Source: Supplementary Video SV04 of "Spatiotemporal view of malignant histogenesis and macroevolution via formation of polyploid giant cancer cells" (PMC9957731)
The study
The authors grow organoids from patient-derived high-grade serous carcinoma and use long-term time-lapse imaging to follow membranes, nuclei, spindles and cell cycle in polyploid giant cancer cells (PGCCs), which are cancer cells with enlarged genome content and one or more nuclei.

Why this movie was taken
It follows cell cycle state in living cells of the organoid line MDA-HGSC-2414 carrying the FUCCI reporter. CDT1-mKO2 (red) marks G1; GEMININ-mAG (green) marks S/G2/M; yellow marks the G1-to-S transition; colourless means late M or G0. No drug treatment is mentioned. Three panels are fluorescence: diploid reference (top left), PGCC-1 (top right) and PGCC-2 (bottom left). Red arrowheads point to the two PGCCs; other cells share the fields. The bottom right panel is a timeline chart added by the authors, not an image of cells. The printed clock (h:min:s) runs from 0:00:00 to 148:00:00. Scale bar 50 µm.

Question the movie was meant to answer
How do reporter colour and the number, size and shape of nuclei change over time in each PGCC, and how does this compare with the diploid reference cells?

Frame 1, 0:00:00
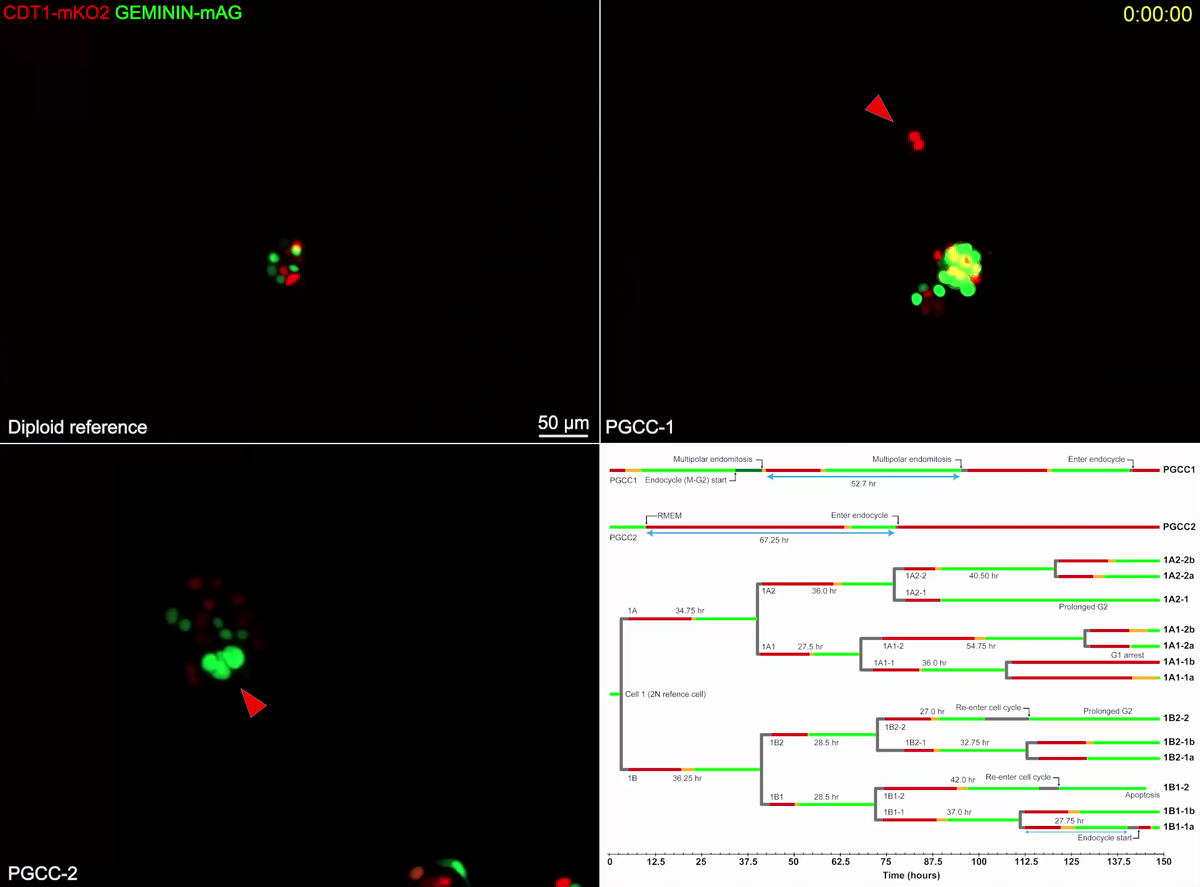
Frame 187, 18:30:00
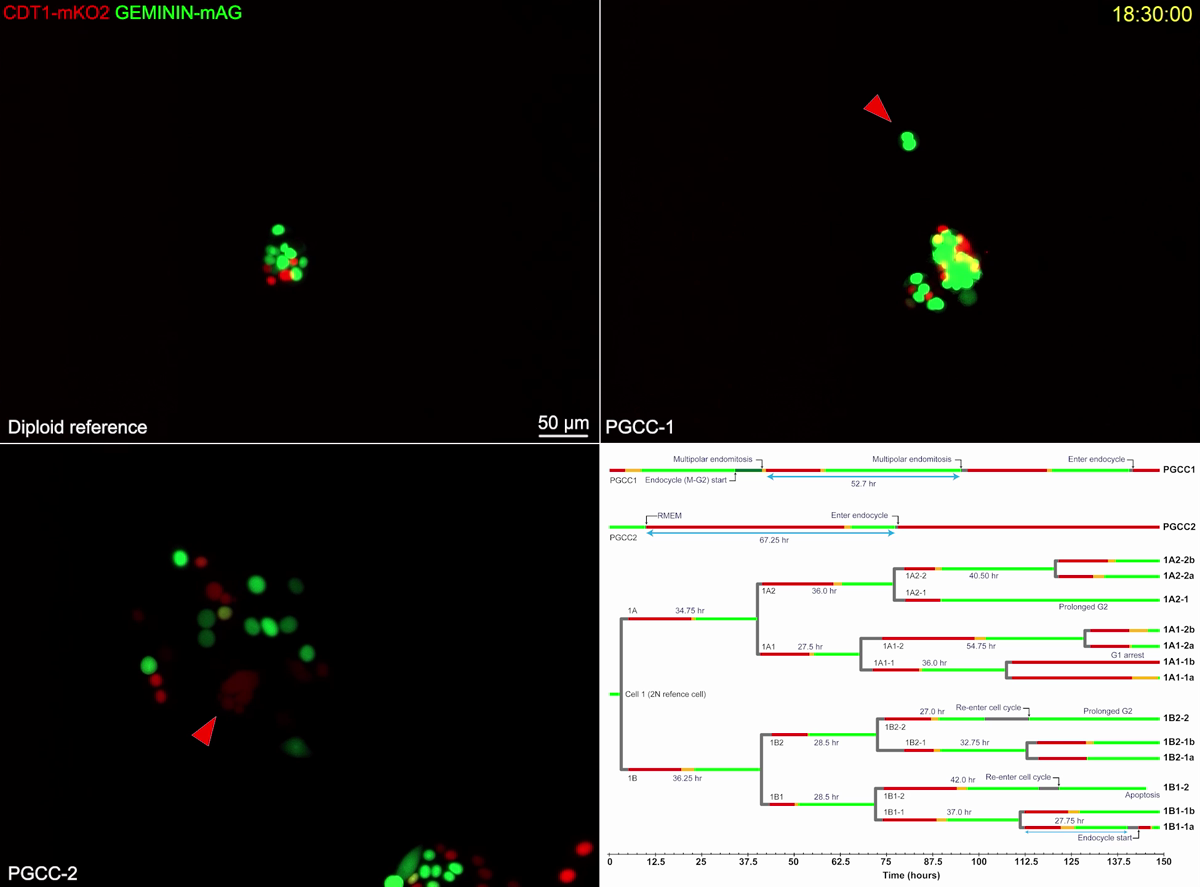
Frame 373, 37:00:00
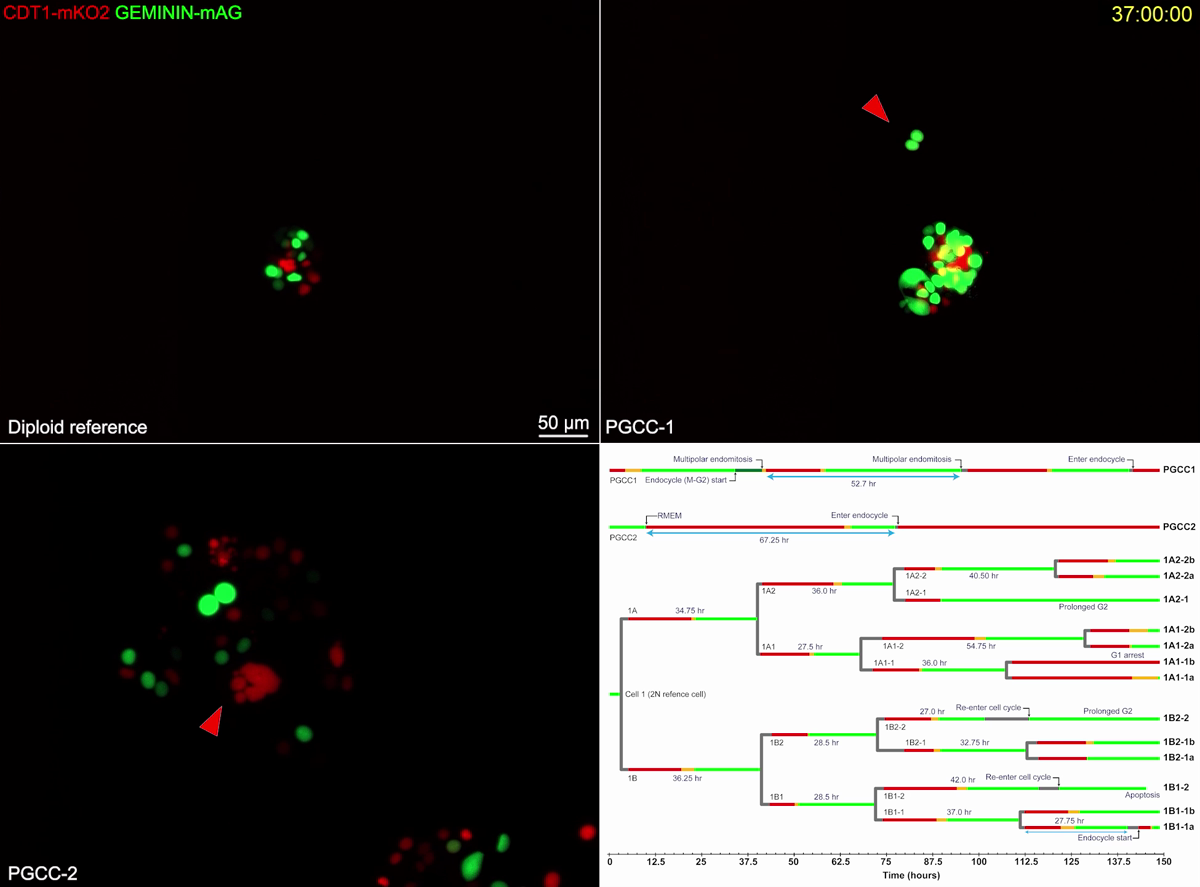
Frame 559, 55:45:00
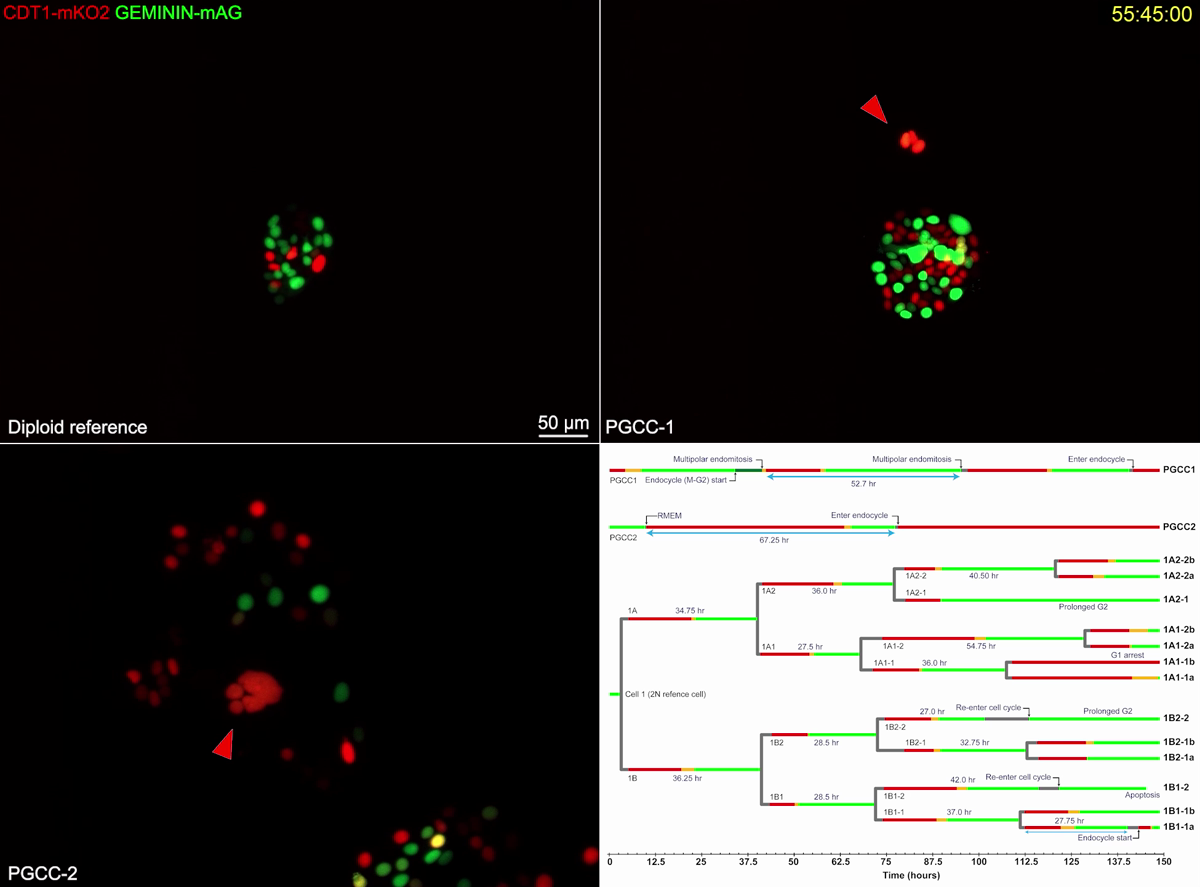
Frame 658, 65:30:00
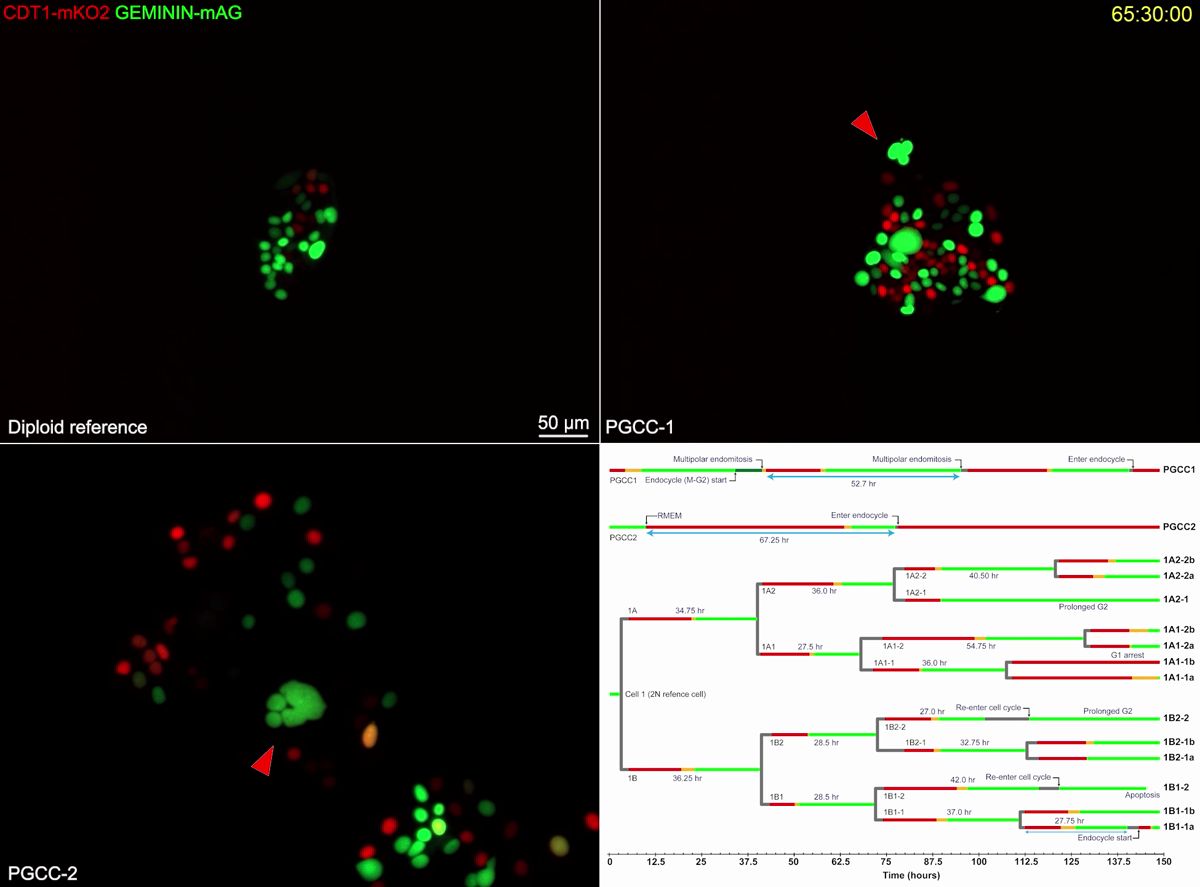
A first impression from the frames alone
Reversible geminin dip: partial return to a G1-like state, then mitosis about 6 h later. Seen: both nuclei dim together from about 31:00 to less than a fifth of their geminin at 33:45, gain a trace of CDT1, rebuild geminin by 37:00, and release it through a rounded cell at 40:00. Neighbours stay bright, which argues against field dimming. Known: APC/C-Cdh1 activation in G2 normally commits a cell to exit (endocycle or senescence). Inference: APC/C switched on only partly and was reversed before commitment. The authors mark an endocycle start here, but the gap to mitosis leaves little time for a full new S phase, so this may be an aborted endocycle rather than a completed one.

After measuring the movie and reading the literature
Giant cancer cell's division signal dips, then recovers
One giant cancer cell with two nuclei lost most of a protein that marks the run-up to division, regained it within about three hours and then entered division; the authors already show and plot this dip but call it a brief opening of the nuclear envelope, which these pixels do not support.

What cannot be tested comes first: this movie has no APC/C, CDK, chromatin, envelope or DNA-synthesis marker, and the event is 1 of 5 mitosis-free geminin losses followed in 3 cells.

PGCC-1 has two nuclei. From 30 h both dim together: displayed geminin falls from a clipped 241 to 44 at 33.7 h and returns to 221 at 37.0 h. At 40.0 h the cell becomes one filled green ball and then loses its green within one sampled step. A weak CDT1 signal, about 15% of its G1 value, peaks at 35.3 h. Neighbour green does fall 21% and nuclear edges soften, but red rising at the green minimum argues against focus. The observation is confirmed; clipping hides an earlier start near 24-25 h.

The source paper already shows it. Fig. 4A labels it 'Transient NEB' and 'NEB abort', draws a return from M to G2 and plots both reporters; the text speaks of transitory membrane breakdown; the chart says 'Endocycle (M-G2) start'.

The envelope reading does not fit. In two true breakdowns geminin fills the cell (PGCC-2). Here the nuclei stay outlined, the cytoplasm is at background and whole-cell green drops about eightfold. A faint halo is seen earlier, about 1% of nuclear signal, gone before the dip. Loss by degradation fits better, and its pace lies nearer the three measured complete losses (1.2-4.0 h) than mitotic exit (0.3 h or less).

I favour an incomplete mitotic bypass that was reversed, about 60%. The 6.3 h to mitosis is half the shortest diploid green phase in the chart (12.5 h). Against this, the reporter order also suits a short G1/S, and nuclear area at the trough equals that of the first G1, so neither finished replication before the dip nor absence of it afterwards is shown. APC/C is inferred only. The first reader is partly supported: 'aborted endocycle' is reasonable, 'normally commits' is too strong.

The nearest paper, PMC7619399, already reports incomplete geminin degradation during mitotic bypass; PMC12316910 reports its slow pace and PMC10338338 APC/C re-activation in S/G2. Left as new is a re-reading: one untreated two-nucleus cell that turned back and then entered mitosis. The other two-nucleus cell that regained green did not visibly divide afterwards, so no wider claim is made.

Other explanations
1. Transient envelope breakdown and recovery, the authors' label (about 8%). For: faint green around the nuclei at about 10-28 h. Against: it is about 1% of nuclear signal and gone by 29 h, before the dip; whole-cell green falls about 8-fold, which redistribution alone does not give; two true breakdowns fill the cell (PGCC-1 at 40.0 h; PGCC-2 at 8:15). A small early leak, or glare round clipped nuclei, could give the halo.
2. Short endocycle with full S phase, or partial re-replication (about 15%). For: reporter order. Against: 6.3 h, low CDT1, geminin never at zero, no area gain (weak test).
3. Fall in reporter synthesis, or S-phase stress without APC/C change (about 12%). For: slow fall; first S phase not shown to be complete. Against: CDT1 rises at the same time.
4. Focus, field or bleaching artefact (about 5%). For: neighbour green dips 21% and edges soften. Against: colours move in opposite directions, the dip exceeds 80%, and the authors' unclipped plot has it too.

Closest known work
Nearest: PMC7619399 (opened, passages read). Cyclin E-expressing U2OS cells degrade mVenus-geminin without mitosis, Cdh1 being needed for the resulting genome doubling; bypass is 'highly variable in length and often aberrant', with geminin loss that 'began but did not go to completion' before S phase. Same: incomplete geminin loss in interphase. Differs: induced cyclin E and S-phase entry next; left as new is only a return to mitosis about 6 h later, in 1 untreated two-nucleus cell.
PMC12316910 (opened, passages): damaged G2 cells lose geminin over more than 4 h, against 30 min in mitosis. Differs: arrest that is made irreversible, p53/p21 needed.
PMC10338338 (opened, passages): S/G2 cells re-activate APC/C after mitogen or CDK4/6 loss; 4N G0-like state. Differs: drug or starvation.
PMC5177773 (opened, passages): FUCCI endoreplication in paclitaxel-induced PGCCs; no partial dip in passages read.
PMC9957731 (opened): the source; same cell.
PMC5418196 (abstract only, from search): Cdh1-dependent exit in G2.

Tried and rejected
Envelope breakdown: tested by cytoplasmic ring and whole-cell sum; absent in the dip, present at 40.0 h. Nuclear shrinkage during the fall: dropped, clipped nuclei look larger; unclipped area then measured and found uninformative for DNA. CDT1 rise in the unarrowed cell's gap: only a faint, block-like red haze and about 6 corrected counts at 66-67 h, where the 0.152 factor does not fit that panel (-13 when bright); not claimed. The gap values 'max smoothed R' come from neighbours and were not used. Its second loss could not be measured cleanly (62 then 110, bright neighbours enter the box), so it rests on the eye. The 'pair gain' 150-to-30 line in a check is meaningless. Diploid lineages could not be matched. PMC3941548: not relevant.

